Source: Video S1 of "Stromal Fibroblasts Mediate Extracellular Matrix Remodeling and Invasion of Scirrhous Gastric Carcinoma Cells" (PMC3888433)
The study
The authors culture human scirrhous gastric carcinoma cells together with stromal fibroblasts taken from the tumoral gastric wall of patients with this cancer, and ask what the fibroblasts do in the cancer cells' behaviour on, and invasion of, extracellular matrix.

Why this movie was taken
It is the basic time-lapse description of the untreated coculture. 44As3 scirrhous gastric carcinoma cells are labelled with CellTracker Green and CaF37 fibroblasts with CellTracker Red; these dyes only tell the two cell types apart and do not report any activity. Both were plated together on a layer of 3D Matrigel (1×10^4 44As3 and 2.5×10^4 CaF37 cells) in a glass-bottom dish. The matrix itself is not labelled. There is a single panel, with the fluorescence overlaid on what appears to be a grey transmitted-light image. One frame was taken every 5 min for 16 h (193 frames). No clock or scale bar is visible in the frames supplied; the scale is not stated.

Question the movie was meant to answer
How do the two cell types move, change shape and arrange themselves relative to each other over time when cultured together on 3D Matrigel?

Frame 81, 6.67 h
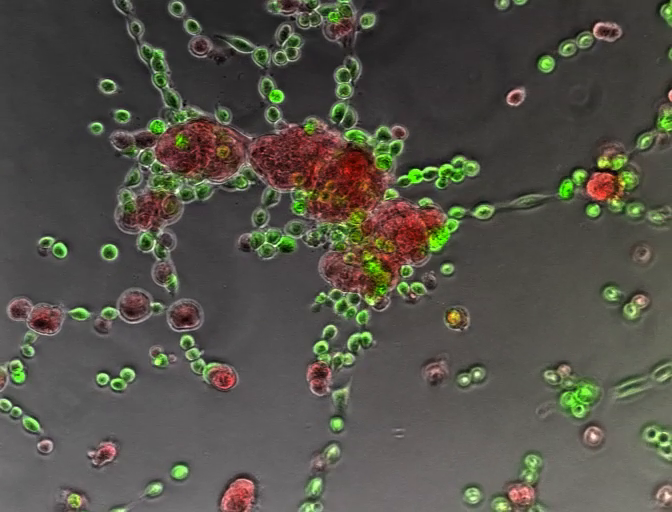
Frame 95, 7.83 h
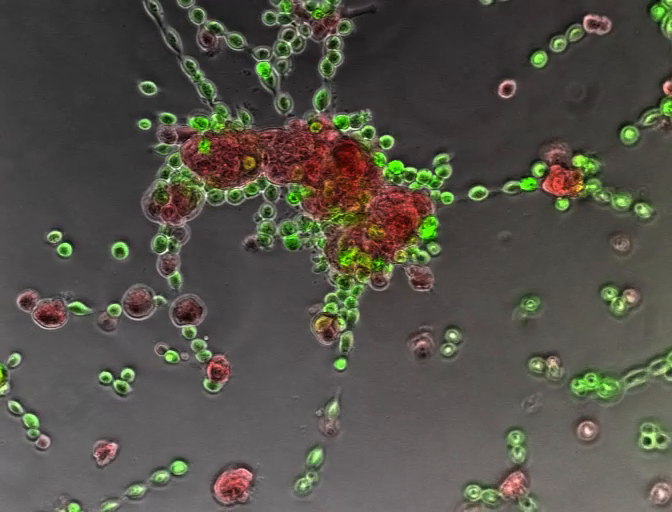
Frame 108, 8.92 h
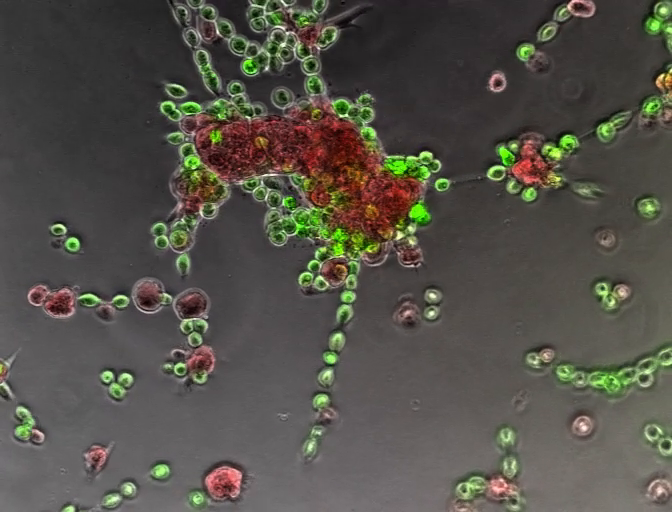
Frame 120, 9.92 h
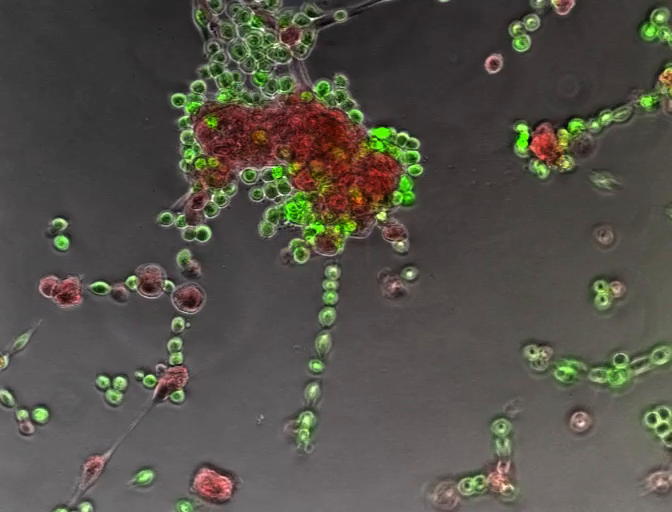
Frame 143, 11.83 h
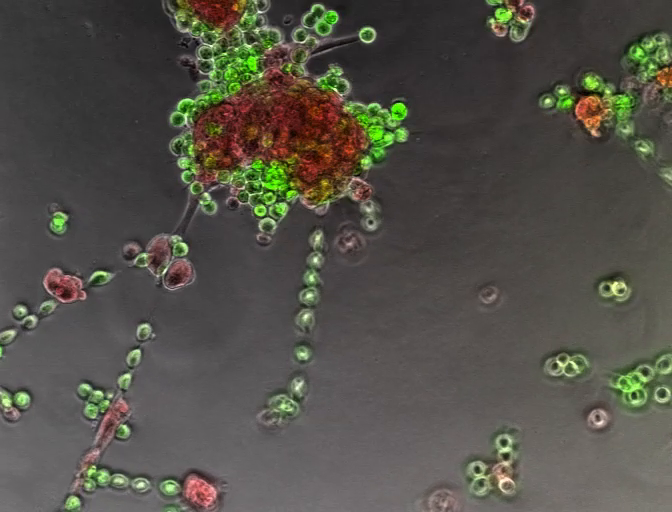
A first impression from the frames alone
Sudden bridge failure gives elastic recoil of linked and unlinked cells. Seen: after hours of inward hauling, the link fails between 9.67 and 9.75 h. Within one 5-min step the clump springs outward and the mass recoils the other way. An unlinked spindle and a round fibroblast beyond the clump also jump outward, by less, while more distant cells stay put. Inference: this is an accidental ablation experiment. It shows stored elastic tension shared between the cell bridge and the unlabelled gel, with pull from the clump's far-side file possibly adding to it. Matrigel is often treated as viscous and yielding, so fast recoil after hours of loading is notable: part of the strain had not relaxed or been remodelled.

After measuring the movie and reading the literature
A snapped cell bridge springs both sides apart
When a thread of cells joining two tumour-fibroblast clumps broke, the clumps sprang apart and several nearby unattached cells jumped too; a second break in a sister movie moved marker beads in the gel, so the gel was under elastic tension, although only about a fifth of the small clump's earlier travel came back at once.

What could not be tested comes first: nobody cut the bridge, frames are 5 min apart, S1 has no gel markers, and no movie tests whether myosin is needed for the recoil. Each count below is from one break.

Fibroblast clumps on Matrigel haul one another together along threads of cells. In S1 one thread fails between 9.67 and 9.75 h. The small clump, drawn inward 115 px over 3.7 h, springs back 24.6 px in one step, then by shrinking steps to about 45 px, and stalls. The mass recoils the other way by about 5-7 px. Of 7 off-bridge patches within 190 px, 4 jump away from the break well outside their own usual steps; one more does so weakly and two do not. None of 8 patches beyond 250 px changes by more than |z|=3. Opposite directions exclude a stage shift. The fall with distance is only broad: a cell 88 px to the side moves less than one 121 px away.

Release of tension is the best explanation. It was not gel alone: the file on the clump's far side also shortened at the break. But that file cannot push the mass and the cells below it leftward.

The missing bead test exists by accident in S4. A similar bridge breaks at 86->87. On the outer side 11 of 16 beads, and 8 of 13 lying off the chain, move more than 1 px outward; in 16 other steps the count is 0-3. On the inner side the median inward motion rises to 2.3 px from 0.6-1.3, though the count beyond 1 px is not unusual. So gel recoil at a bridge break is seen, small, in one event. That the same gel motion carried the S1 spindle is inferred; a hidden link is possible.

No clear break was found in S5, S3 or S6. With one movie per condition, that says nothing firm about fibroblasts alone or ROCK.

The stored-strain claim must be narrowed. About a fifth of the clump's travel returned at once and under two fifths in 35 min, some perhaps by active pull. Most did not return.

The source text read describes pulling protrusions, chains and bead motion but no rebound, and Fig. 2A omits this clump; Figs S1 and 7 do not show it. The kind of event is known: PMC6834294 reports narrow clusters on Matrigel that break and retract with the matrix moving along, and hypothesises elastic behaviour over minutes and plastic over hours. What is left as new is a set of numbers for two natural breaks, not a new behaviour.

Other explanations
Stage jump, drift or dropped frame: excluded by opposite signs and still far patches. <0.01.

Pull by the right-hand file alone, no gel tension: the file does shorten, but does not explain the leftward recoil of the mass and of two patches below it, nor the S4 beads. As sole cause 0.05.

Active migration of spindle and fibroblast: both reverse exactly at the break; <0.05. The fibroblast later turns back inward at -2.9 and -3.6 px/frame, faster than before and unexplained, so it may also migrate.

Gel tear between mass and clump rather than, or as well as, failure of the bridge: not excluded; specks there could not be matched across the step. 0.15.

Hidden process linking spindle to clump: not excluded; the spindle later lines up with the clump. 0.2, for that one cell.

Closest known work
PMC6834294 (Matrigel patterning reflects multicellular contractility), opened in part. Same: cells on Matrigel contract the composite; 'long and narrow clusters eventually break and retract'; cells and ECM features move together; the authors hypothesise elastic or viscoelastic behaviour over minutes and plastic deformation and breakage over hours. Different: four cell types, seeded as dense layers; in the passages read there is no displacement map, bead step or recovered fraction for a single break. Left as new: only those numbers, from one break in each of two coculture movies.

Not opened, abstracts only: PMC6590889 (fibroblasts speed coalescence of breast cancer aggregates in Matrigel); PMC6472805 and PMC5635002 (irreversible collagen or fibrin remodelling by cell forces); PMC6327038 (cell-force matrix reorganisation in network assembly).

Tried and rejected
Stage jump. First jump detector, which missed the known event. Matching gel specks across the break. Template track of the clump (match 0.5 at the break), replaced by red centroid. A first seed for the lone lower cell gave -12.9 px; re-seeded on the cell it gives -0.4 with match 0.99. Patch at 208 px, +5.4 px, match 0.77, only 2 earlier steps: untestable. Elastic point-force fit not made: too few free cells. S4 step 102 and S5 steps 22, 46, 74: no visible bridge break. Whole-pixel bead test replaced by sub-pixel test with 16 control steps; my earlier wording that the outer side was about 0 in the steps before and after was too tidy: nearest whole-pixel bin was -2.0 in the step before.

